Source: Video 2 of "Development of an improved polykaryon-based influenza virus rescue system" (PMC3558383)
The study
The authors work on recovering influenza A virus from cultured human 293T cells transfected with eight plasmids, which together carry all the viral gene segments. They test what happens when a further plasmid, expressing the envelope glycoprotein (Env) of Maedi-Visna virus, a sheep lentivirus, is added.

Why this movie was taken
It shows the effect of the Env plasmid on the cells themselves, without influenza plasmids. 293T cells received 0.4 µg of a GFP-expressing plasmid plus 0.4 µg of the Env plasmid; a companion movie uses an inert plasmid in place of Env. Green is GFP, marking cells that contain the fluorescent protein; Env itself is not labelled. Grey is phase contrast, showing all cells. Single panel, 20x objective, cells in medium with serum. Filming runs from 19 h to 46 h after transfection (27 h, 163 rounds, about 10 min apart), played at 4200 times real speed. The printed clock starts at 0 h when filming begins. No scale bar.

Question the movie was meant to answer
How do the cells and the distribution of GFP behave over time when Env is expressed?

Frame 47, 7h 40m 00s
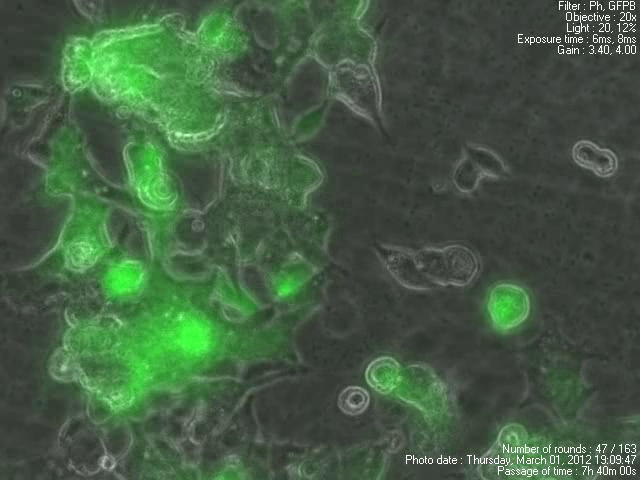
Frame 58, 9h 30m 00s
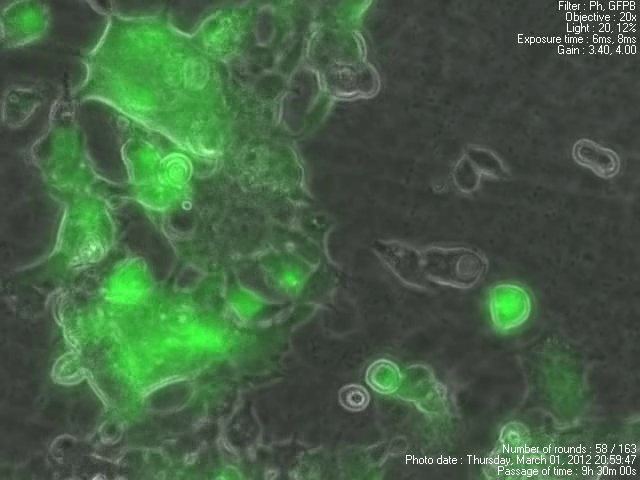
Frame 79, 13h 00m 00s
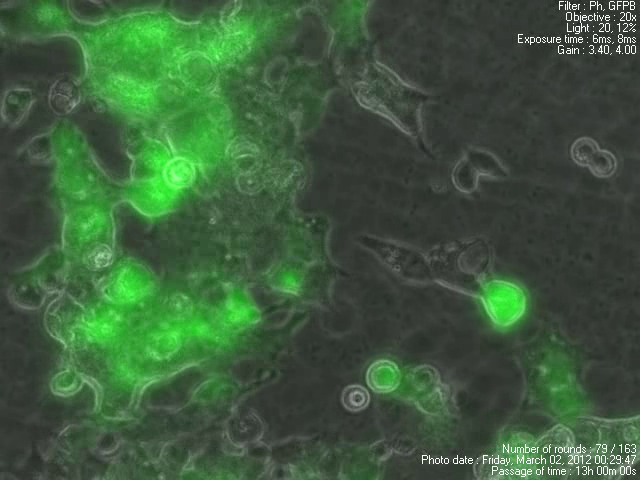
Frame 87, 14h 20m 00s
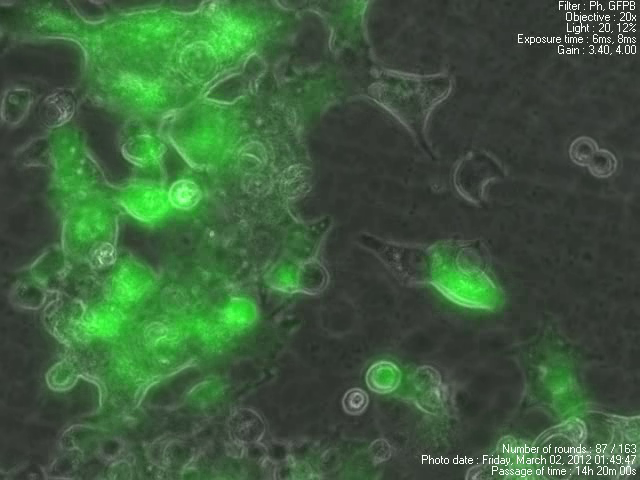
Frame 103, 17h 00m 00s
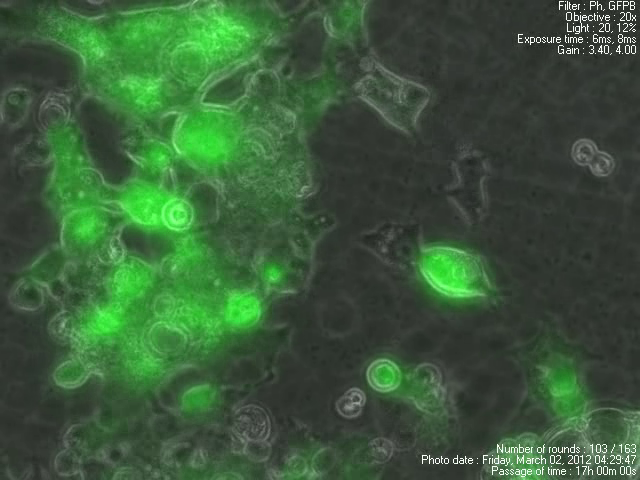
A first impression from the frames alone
Fusion in two stages: about two hours of silent contact, then GFP transfer much slower than free diffusion would allow. Seen in the frames and notes: contact by about 11h50, neighbour dark at 13h40, GFP inside it at 13h50, both sides about equal by 14h30 with summed signal nearly constant. Established: soluble GFP crosses a cell-sized distance in seconds to a few minutes when nothing restricts it. Inference: about 40 minutes to equalise suggests a narrow pore or few pores that widen slowly, so the filling curve may report Maedi-Visna Env pore growth. The preceding delay would be a separate step, such as receptor engagement or Env reaching the contact.

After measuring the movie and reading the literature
Two cells join widely after silent contact
In one pair of cells, a glowing cell touched a dark one for about two hours with no detectable dye passing, then a wide opening appeared within ten minutes, and most of the later slow brightening goes with the glowing cell's body merging into its neighbour, so it cannot be read as a clock of a tiny pore.

Limits first. This is one event in one movie. Cell thickness was not measured, frames are 10 minutes apart, Env is not labelled, and there is no fusion-dead control, so pore behaviour cannot be measured here.

When a viral envelope protein sits on a cell surface, that cell can fuse with its neighbour. The movie holds one isolated example: a GFP cell and a dark neighbour. The first reader saw two hours of silent contact, then a 40-minute transfer, and proposed that the curve reports a narrow, slowly widening pore.

The events are real. The cells meet at frames 70-71 and their boundary persists to frame 83. Through this the recipient sits at the colour floor of the compressed video; a leak below about 1% of the donor peak would be hidden. At frame 84 GFP is inside, and a fixed region climbs 23, 41, 56, 71, 82. Nearer the junction it is full in 20-30 minutes, further off it climbs for over two hours. There is no single filling time.

The pore reading does not follow. At the first GFP-positive frame the outline between the cells has opened, GFP spans the recipient strip, and the neck measures 23-27 pixels against a donor of 44. The donor then leaves its place: its old footprint falls from 60% of the signal to 8% by frame 88, where two standing compartments of similar size would keep about half, and a rear edge traced in phase alone advances 26 pixels. The pair ends as one round cell. An estimate from assumed cell size and GFP diffusion puts the required pore near 14 nm, against a neck of micrometres.

Some measurements go the other way. Between frames 83 and 84 the footprint loses a quarter of its share while the phase edge moves only 3 pixels, so dye also moved ahead of the body. The long dim stretch at frame 84 is not matched by the mature cell, so mixing may have been incomplete then. Total GFP rises about 16%. A flat neighbour at lower right brightens smoothly over ten hours, probably by its own expression, but slow transfer is not excluded.

The wait is an observation without an assigned cause. In the no-Env control one bright cell stayed by a dark one without filling it, a weak check because cells overlap.

The paper reports GFP transfer; the passages and all four figures give no timing. Variable waits and separate opening and widening are known for spike, HIV Env and reovirus fusogens. This is one more example of known behaviour.

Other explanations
Narrow, slowly widening pore sets the whole 40-min curve: about 8%. For: gradual rise, low signal along much of the recipient at 84. Against: micrometre neck at the first positive frame, footprint empties. A short narrow-pore stage before 84 cannot be excluded.
Donor crawls onto the recipient without fusing: about 7%. For: the body moves and a round phase body stays dim. Against: one smooth outline, GFP at once through the recipient strip, one round cell by 130.
Recipient switches on its own GFP: about 2% here. Against: steps of +29 in one interval. This does fit a different cell: a flat neighbour at lower right brightens smoothly from 4 to 62 units over frames 21-84 with no step above 3.1 and ends brighter than the adjoining syncytium (96 against 33). Expression is likeliest there, but slow transfer is not excluded; it is the one possible slow case and is not counted as fusion.
Remaining about 3%: other.
Delay as a defined Env step (receptor engagement or Env arrival): cannot tell. Random waiting, small contact area or hidden hemifusion fit equally. One other dark cell stays next to the fused cell, near the floor (5.5-12) to frame 99 and 7-17 at 110-150; 36 at 163 as the bright cell moves into the ROI.

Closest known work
Nearest: PMC8104966 (opened in passages), SARS-CoV-2 spike/ACE2 live imaging: fusion often within minutes of contact but frequently after longer, then pore dilation. Same: variable wait, then opening. Differs: fusogen, labelled proteins, dozens of events. Left as new: only one Maedi-Visna Env example with about 2 h of contact.
PMC10507024 (passages): contact, small pore with mCherry entry, visible pore, widening, timed by 4D confocal.
PMC2653015 (passages): HIV Env, lag about 15 min, aqueous dye mixing about 20 min after mixing cells; population timing.
PMC2646142 (passages): reovirus FAST proteins; pore opening separate from slower expansion, also cited for C. elegans and yeast. This supports slow pore expansion as a general possibility.
PMC3970140 (passages): tetraspanins block HIV-1 fusion between hemifusion and pore opening.
PMC5823155 (opened): short record, no matching passage.
No Maedi-Visna Env fusion kinetics found in six searches, of which one named the virus: weak evidence of absence.

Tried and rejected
Two-compartment fit: dropped, because the compartments do not stay in place, so a rate would mix movement with exchange. Mature-cell thickness control: did not settle frame 84. Pre-fusion leak: limited by compression floor. Round body in the recipient as a slow compartment: it stays about 0.2-0.4 of its surroundings. Second dark-recipient fusion: none clean in the jump search; upper-right cell, frames 112-122, overlaps neighbours; upper-left merger at 45-47 had both partners green; lower-right flat cell brightens smoothly. My earlier description of the change as bodily movement alone was too strong and is narrowed.

